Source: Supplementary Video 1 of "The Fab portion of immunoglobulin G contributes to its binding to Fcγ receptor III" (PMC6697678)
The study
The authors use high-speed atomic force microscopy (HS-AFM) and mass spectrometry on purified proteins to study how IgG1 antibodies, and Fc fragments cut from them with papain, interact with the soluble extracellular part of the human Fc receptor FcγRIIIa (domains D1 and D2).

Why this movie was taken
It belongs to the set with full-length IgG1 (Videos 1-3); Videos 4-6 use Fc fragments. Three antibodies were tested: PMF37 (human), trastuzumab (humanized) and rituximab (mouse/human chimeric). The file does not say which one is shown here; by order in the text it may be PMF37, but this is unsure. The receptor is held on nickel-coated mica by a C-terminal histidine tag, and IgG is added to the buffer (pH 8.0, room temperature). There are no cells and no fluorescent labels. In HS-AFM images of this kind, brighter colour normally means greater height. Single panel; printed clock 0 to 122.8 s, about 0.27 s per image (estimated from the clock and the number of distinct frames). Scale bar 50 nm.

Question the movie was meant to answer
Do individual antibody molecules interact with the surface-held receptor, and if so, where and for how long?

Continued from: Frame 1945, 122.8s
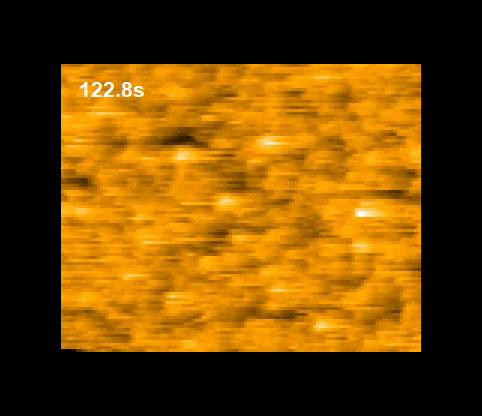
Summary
FcγRIIIa ectodomains, anchored by histidine tags, form a crowded layer whose fine relief keeps changing, as flexible tethers would allow; the antibody is rituximab, according to the movie's title card. IgG should bind singly and reversibly, because one receptor engages one Fc asymmetrically (PMC6641210). From 0 to 1.4 s the layer holds steady, with a few tall spots already present. From 1.6 to 5.4 s the tip repeatedly loses the surface; IgG injection is the likely cause, since the companion movies show the same early loss. From 5.6 s the same layer is back, displaced in the view by about 65 nm, and it then drifts slowly by about 60 nm more. Tall protrusions are rare until 40 s, about 0.3 per scan, rise to about two per scan at 60-80 s, and then number one to two before easing at the end. An edge site is intermittently raised until 39 s. A cleft opens by 37.4 s and closes by 45.2 s. Held protrusions include one from 44 to about 48 s, one from 51 to 56 s, a central one from 63 to 82.4 s, a broad edge one from 62 to about 90 s, a two-lobed one from 79.2 to 83.2 s, one from 87 s that is steady to 103 s and intermittent to 109.4 s, and one from 102.2 to 115.8 s. Short visits continue to the end, and no lasting coating forms.

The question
The movie answers partly. Protrusions of suitable size appear abruptly on flat sites, stay and vanish, and become several times more frequent during the minute after the disturbance, so transient single-IgG binding is likely. The best evidence is at 63-82.4, 87-103 and 102.2-115.8 s, with the two-lobed form at 80.6-82 s. Apparent stays range from one scan (0.2 s) to about 20 s, followed nearly scan by scan, though brief dips leave room for loss and rebinding. No protrusion shows three lobes, so identity is unproven and the movie cannot say whether Fc or Fab touches the receptor. The receptor-only stretch lasts only 1.4 s, and a spot that recurs from 7 to 16 s already stood there before the disturbance, so a longer receptor-only control is needed.

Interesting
First, some candidates step sideways: the lower one moves roughly 7-20 nm at a time between 92.4 and 99.8 s and reverses once, and the central one appears about 20 nm away just before it disappears. The layer drifts far too slowly to explain this. An IgG could release and re-engage neighbouring receptors, helped by two contact sites. Confidence is low to moderate; sparser receptors, Fc alone and varied tip force would test it.

Second, stays seem mixed: some protrusions last one scan, others 10 s or more. In surface plasmon resonance, some IgG-FcγRIIIa pairs dissociate at or near the instrument's limit of 0.1 per second (PMC6641210), a mean stay near 10 s or less, so the longer ones need no special mechanism. The companion movie of rituximab Fc alone also fills with protrusions, several lasting over 8 s, so Fc contact could account for such stays; a Fab contribution is neither shown nor excluded. Fc glycoforms or receptor clusters could widen the spread. Confidence is low with so few events; dwell-time distributions for glycan-defined IgG, Fc and Fab, plus excess soluble receptor as competitor, would separate these.

Third, the layer opens and closes a cleft (37.4-45.2 s) while other gaps recur for many seconds. Tethered receptors may slide or exchange, altering the spacing available to IgG. Confidence is moderate that the layer rearranges, low about why; receptor-only movies at several forces, and a firmer anchor than the histidine tag, would tell.

